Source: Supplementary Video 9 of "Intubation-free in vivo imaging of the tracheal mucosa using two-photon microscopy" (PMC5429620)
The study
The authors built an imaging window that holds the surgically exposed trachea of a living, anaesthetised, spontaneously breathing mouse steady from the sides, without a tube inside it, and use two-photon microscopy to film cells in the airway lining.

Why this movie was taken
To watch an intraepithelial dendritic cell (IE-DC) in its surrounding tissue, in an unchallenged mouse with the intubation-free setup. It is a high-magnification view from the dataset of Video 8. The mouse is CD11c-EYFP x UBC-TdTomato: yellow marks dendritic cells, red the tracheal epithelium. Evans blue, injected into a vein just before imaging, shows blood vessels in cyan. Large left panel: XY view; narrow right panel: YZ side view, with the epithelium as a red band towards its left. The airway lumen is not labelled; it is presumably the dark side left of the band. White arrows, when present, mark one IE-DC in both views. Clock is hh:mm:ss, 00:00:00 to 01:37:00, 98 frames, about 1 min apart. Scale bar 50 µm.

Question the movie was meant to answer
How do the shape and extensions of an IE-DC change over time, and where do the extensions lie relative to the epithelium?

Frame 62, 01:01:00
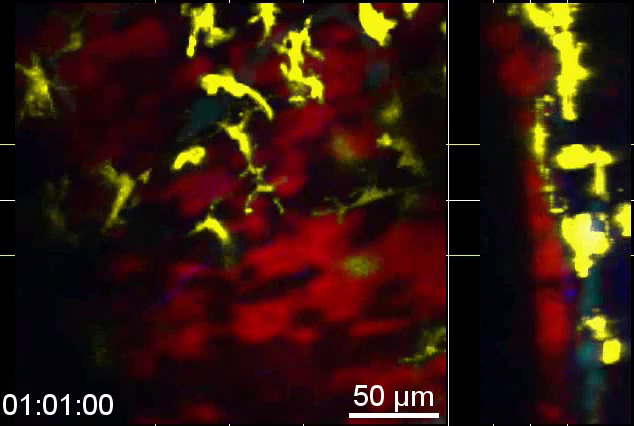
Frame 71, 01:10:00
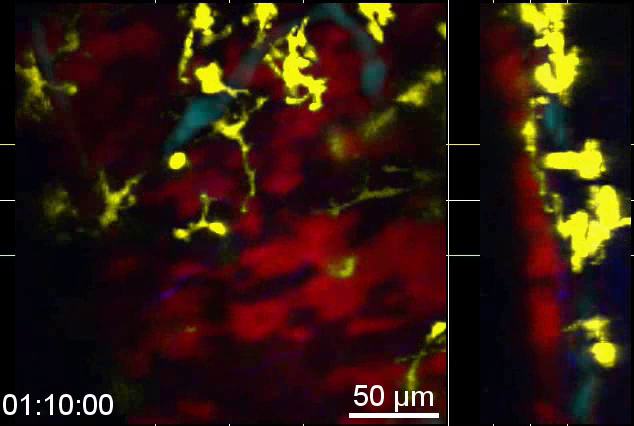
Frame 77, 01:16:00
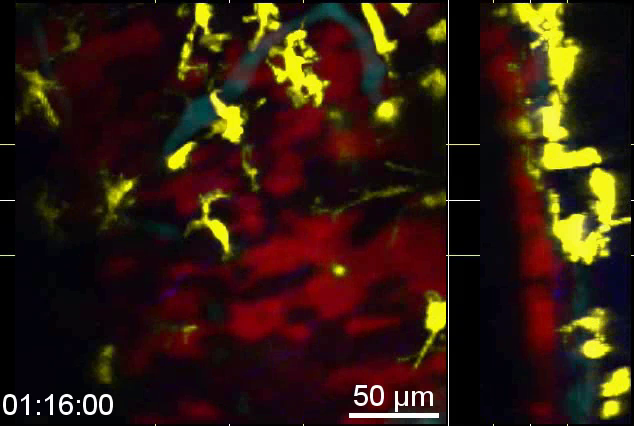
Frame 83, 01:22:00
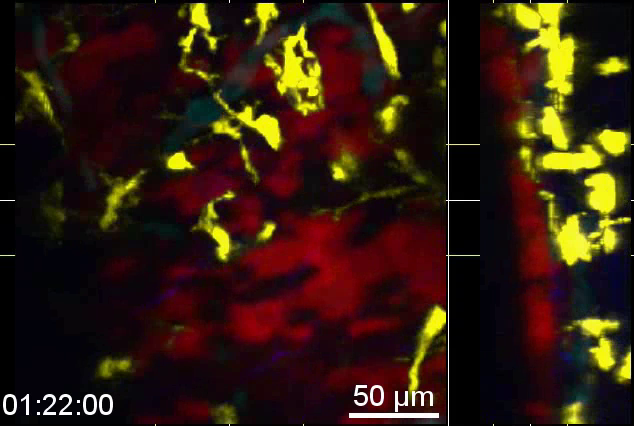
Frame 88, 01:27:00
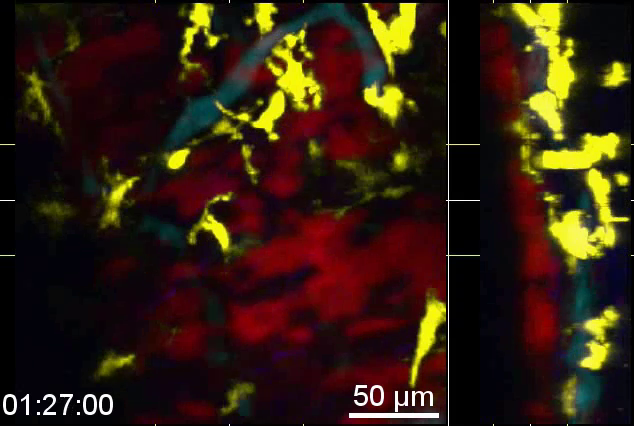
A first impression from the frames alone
The marked cell ends as a thin branched skeleton with no obvious cell body. Seen: a thick body at 00:20-00:38 becomes a thick arm at 00:55-00:58, a small hub by 01:10, then faint strands and beads by 01:37, while neighbouring EYFP cells stay saturated. Simple bleaching does not easily explain loss in one cell among bright neighbours, although saturation could hide their dimming. Knowledge: a living dendritic cell needs a nucleus-containing body. Inference: the body may have left the section or become hidden beneath the crawling neighbour, the cell may have flattened or be failing, or identity may have switched between overlapping cells. The relocation story ends at this unexplained volume loss.

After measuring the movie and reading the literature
The "vanished" cell body had moved, then dimmed
An airway dendritic cell that seems to end as an empty skeleton has most likely slid its body about 30 µm along one of its own arms into the small hub, and most of its later fading is shared by the tissue around it.

What cannot be tested comes first: there is no nuclear marker and no unsaturated stack, so neither the nucleus nor the cell's true volume can be followed. One measurement also goes against a clean story: total yellow in the layer beneath the epithelium falls 25% from frame 56 to frame 71, although that window includes other cells.

The first reader saw the marked dendritic cell end as a faint skeleton and asked where its body went. The thinning of the old site is real. The missing body is most likely the hub. From about frame 46 the cell's bright mass shifts into the long arm it had already extended, and between frames 54 and 74 travels along it to the hub, where it stays: about 30 µm in about 30 minutes overall. During frames 48-56 two masses coexist, so the transfer is gradual rather than a single blob moving. The hub is compact, with a radius near that of the original body (3.2 against 3.5 µm).

The alternatives do poorly. The hub lies inside both displayed slabs. The crawling neighbour covers it only after the move, and hub and tail reappear afterwards.

The same form occurs in a separate dataset. In Video 4, 1 of 5 arrowed cells slides its thick part about 18 µm along its own zigzag arm, leaving a thin tail, mostly at frames 15-28 and starting before any crawler touches it; the other four end 6.1-8.5 µm from their start. So this is 2 cells in 2 datasets. Video 8 shows the first cell again and adds no independent count.

The late fading is mostly shared. Between frames 70-73 and 95-98 the hub loses 31%, tdTomato falls 14-27% in 4 of 4 regions, and a distant star-shaped cell loses 20%. It is not uniform: one neighbouring cell brightens, and the tail itself brightens briefly around frame 90. In Video 4, 3 of 4 intraepithelial cell regions lose about half or more while two bright cells lose 8-13%. The authors state that falling signal or movement ended acquisitions. Attenuation, bleaching and shadowing are not separated, and some true shrinkage remains possible.

The paper shows this cell's probing in Fig. 3a, counts extensions in Fig. 2h, and in the parts I read does not mention the shift. The nearest opened paper shows Langerhans cells moving bodily through fish skin toward damage; tracheal dendritic cells were said to migrate minimally. What remains is a modest observation: occasional body relocation along an arm without challenge, cause unknown.

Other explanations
Body left the displayed section (5%): ticks mark the XY slab as z 493-567 px and the YZ slab as x 155-303 px; the hub (z about 515-530, x 220-235) is inside both.
Hidden under or carried off by the crawler (5%): the hub exists by frames 62-74, before overlap at 75-80; hub and tail reappear there by frame 82.
Identity switch (5%): connection is visible through frames 50-74; less certain across 75-81.
Body flattened or shrank (25% as a contributor): half-maximum radius 3.2 to 2.5 µm; layer yellow falls from frame 56. Confounded by attenuation.
Cell failing (10%): slight excess dimming, beaded tail. Against: stable hub position, tail brightens at frame 90, shared red loss. No viability marker, so untested.
Bleaching alone: possible contributor; not separable, and the mid-left cell argues against uniform bleaching.

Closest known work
Nearest opened: PMC12516128 (passages): zebrafish skin Langerhans cells move their whole body through epithelium toward debris or wounds, MTOC ahead of nucleus in 21/25. Same: dendritic immune cell moving its body in an epithelium. Differs: fish skin, injury.
PMC4366375 (passages): CD11c-EYFP cells in mouse trachea, active lateral dendrites below the epithelium, DC 'migrated minimally'. Same tissue and reporter; no body sliding along an arm in the passages read.
PMC3458805 (passages): airway DC velocities in lung slices; no analysis of body shape found.
PMC5429620 (source, opened): same cell, probing only.
PMC12154774 (opened, keyword search gave no match). PMC7490296 (abstract only): neurons move by leading process, then body translocation.
Left as new: only the form of movement, in 2 cells of unchallenged mouse trachea.

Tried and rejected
Withdrawn from my first version: that Video 4 showed no second body shift (I had only looked; measuring found one), and that layer signal is maintained until frame 85 (true of the hub box only; total layer yellow falls from frame 56).
Red-minus-green YZ peak at the hub rows: rejected, overlying yellow depresses it; replaced by yellow-masked XY red.
Fixed-site thickness tracker: shows emptying only.
Video 8 tracker: jumped to neighbours, not used.
Hub measures at frames 76-80: contaminated by the crawler.
'Main' IE-DC box in Video 4 (82 to 127): rose, with crawlers crossing it; counted as not dimming.
Video 4 scale (about 1.18 px/µm) was estimated from the displayed 130 µm bar.

